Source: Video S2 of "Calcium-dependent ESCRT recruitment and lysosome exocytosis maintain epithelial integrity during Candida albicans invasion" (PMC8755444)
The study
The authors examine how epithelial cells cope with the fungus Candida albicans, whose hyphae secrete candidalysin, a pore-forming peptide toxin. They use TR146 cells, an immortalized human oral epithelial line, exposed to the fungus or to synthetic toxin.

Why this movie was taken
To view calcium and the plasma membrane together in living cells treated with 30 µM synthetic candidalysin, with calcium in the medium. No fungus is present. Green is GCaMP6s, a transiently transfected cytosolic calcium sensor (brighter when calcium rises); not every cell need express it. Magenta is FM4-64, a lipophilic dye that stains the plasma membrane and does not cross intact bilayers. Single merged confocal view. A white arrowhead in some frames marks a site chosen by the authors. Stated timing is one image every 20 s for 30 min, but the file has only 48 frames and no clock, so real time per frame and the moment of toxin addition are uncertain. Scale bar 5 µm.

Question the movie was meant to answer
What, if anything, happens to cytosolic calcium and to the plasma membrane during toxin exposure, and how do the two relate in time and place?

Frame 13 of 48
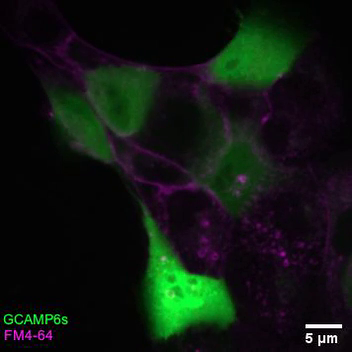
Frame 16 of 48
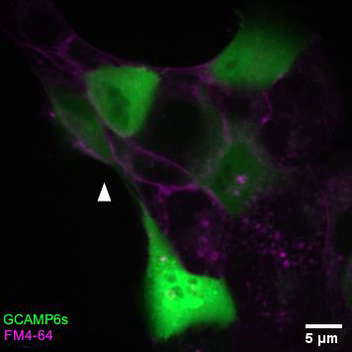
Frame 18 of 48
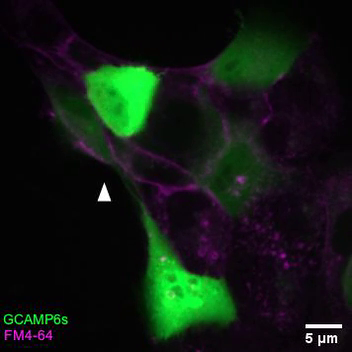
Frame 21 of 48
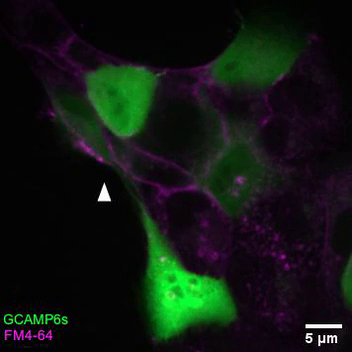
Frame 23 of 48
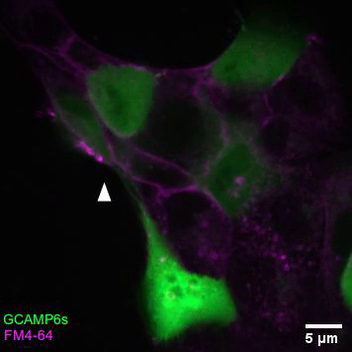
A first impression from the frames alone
Budding has two stages: a dense membrane cluster forms first, then a separate thin-rimmed bleb grows from its tip without retracting. FM4-64 first builds a line, then beads, then vesicle-like profiles (about frames 12-33). From frame 34 a new hollow bleb appears at the cluster's outer end and enlarges to the end (about 1.1, 1.5 and 1.8 µm at frames 39, 43 and 48). Its rim is much dimmer than the cluster, which stays bright at its base. A dim rim would fit a single bilayer and the bright cluster would fit folded or stacked membrane, so these may be two processes: membrane packing, then swelling. ESCRT buds are usually far smaller than 1 µm. The final bleb may therefore be pressure or osmotic swelling of a weakly supported, toxin-loaded patch, with ESCRT acting, if at all, on the smaller beads. That reading is inference.

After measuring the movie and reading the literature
Bright membrane knot forms before a thin-walled bleb
At two of five toxin-induced membrane knots measured in two movies, a bright knot at the cell edge came first and a hollow, thin-walled bubble grew from it minutes later; the paper's own supplementary figure already shows this order, and nothing here shows that two separate mechanisms are at work.

What was not tested comes first. Neither movie carries an ESCRT, actin or volume marker, osmolarity was not varied, and there is no membrane-dye control movie. Cause and mechanism are therefore open.

What is seen is solid at the arrowhead. Plasma-membrane dye at the cell's lower edge is flat until about frame 11, then builds into a line, beads and small rings, more than tripling by frame 34. Only then does a hollow bleb appear beyond the edge. It grows from about 1.0 to 1.8 µm between frames 36 and 48 and its outer margin never moves back. Steady field brightness and position rule out gain and drift as the cause.

How general is it? Five sites could be measured: four in this movie, one in Video S3. Two of five, both picked by the authors, show cluster first and growing bleb later. In S3 the delay is about 4.5-5 min. One site is ambiguous: its dim ring rises alongside the dot and then stops growing. Two clusters made no visible bleb before recording ended. So a cluster is not always followed by a bleb within these windows, and 'budding has two stages' is too broad.

The thin-rim argument is also weaker than first written. In the main movie the rim is between one and about two times an ordinary free edge. In S3 it is 1.1-2.4 times ordinary edges. A single unaltered bilayer is possible here but is not established, and the S3 value leans towards the authors' statement that blebs stain more than plasma membrane.

The two-process reading, with ESCRT confined to small beads, is unsupported. Dark-centred beads precede the bleb, Fig. 4B shows rings of many sizes and domes on bright bases, CHMP2a lies at the base of micrometre-size blebs, and ALG-2 knockdown cuts blebbing to about a third. Bleb size is no argument against ESCRT. Swelling could still provide the outward force, since cortical actin is disturbed, but it is not tested. One continuous damage and shedding response remains the simplest account.

The source already pictures the sequence in Fig. S1C and states non-retraction and progressive extrusion. Its text does not name the stages. The nearest other paper opened, on laser wounds, describes a plug first and ESCRT-driven extrusion later. Little is left as new: an order and a delay read from two sites. The deciding experiment would film CHMP4B, actin and a calcium-insensitive volume dye at many unselected sites under varied osmolarity, scoring cluster and bleb separately.

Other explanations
(a) Two separate mechanisms, packing then osmotic or pressure swelling (first reader): about 20%. For: delay of about 21 frames here and 4.5-5 min in S3; smooth rounded growth; two clusters without a bleb; PtdIns(4,5)P2 and cortical actin disturbed after candidalysin with calcium (Fig. 2E, F). Against: cluster growth slows gradually instead of switching; the rim in S3 is brighter than ordinary membrane (1.1-2.4x), so 'plain single bilayer' is not established; the size argument against ESCRT fails, as CHMP2a sits at micrometre-size bleb bases. Swelling plus ESCRT at the neck is also possible.
(b) A pre-existing bleb entering focus or emerging from glare: about 15% for the main movie; less for S3, a z-projection, although S3 has a brightness dip at frames 25-28 within the delay. The loop box is low both before and after that dip.
(c) Dye loading or gain: about 3% for the bleb (field flat while the bleb box rises 2.7-fold); dye loading may contribute to cluster brightness.
(d) Dye reaching both leaflets or internal membranes, not folding, makes the cluster and S3 rim bright: the authors' reading, not separable here.

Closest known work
PMC8755444 (source, opened): Fig. S1C and Video S3 show the same order; left over is only naming and timing it.
PMC13374510 (passages opened), nearest other paper: after laser wounds annexin A11 forms an electron-dense plug, and ESCRT-III later extrudes and releases the plugged membrane. Same two-step logic; differs in damage and in no thin bleb growing from a dye-bright cluster in the passages read.
PMC12847973 (passages opened): candidalysin removed on shed vesicles, with MEK and annexins involved; no such time course in passages read.
PMC3931818 (passages opened): streptolysin O vesicle shedding, increased by actin disruption; narrow-necked blebs clear pores.
PMC6586354 (passage opened): ShlA-family toxin blebs grow, then retract, unlike here.
PMC13213987 (search abstract only): inward structure at the base of expanding blebs, other setting.
PMC3124372 and PMC3131879: tried, not available.

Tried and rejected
Went against the reading: the far-left site, which by eye looked like a dot-then-ring repeat, shows ring-box signal rising with the dot, so my earlier claim of a second repeat is withdrawn. Two further clusters made no bleb. The S3 rim is brighter than ordinary edges, so my earlier remark that the authors' 'brighter than plasma membrane' statement fits the cluster much better than the rim holds only weakly, for the main movie. The S3 cluster-to-rim contrast is smaller than in the main movie. S3 brightness dips (frames 25-28, near 70) also lower control membrane, and late S3 is saturated, so identity of the loop to 90 min is not traced.
Rejected methods: lower-arc circle fit and widest-gap measure locked onto the neighbouring junction. The intended medium box in a check read 29.9 because it lay on a bright object; 5 was used instead, near the dark values in a check. Lumen green (about 11 against 36 in cell body and 3-4 outside) was not interpreted: colour bleed and calcium-dependence. A membrane budget between cluster and bleb cannot be done: clipping, 8-bit scaling, dye loading, one plane, box overlap.

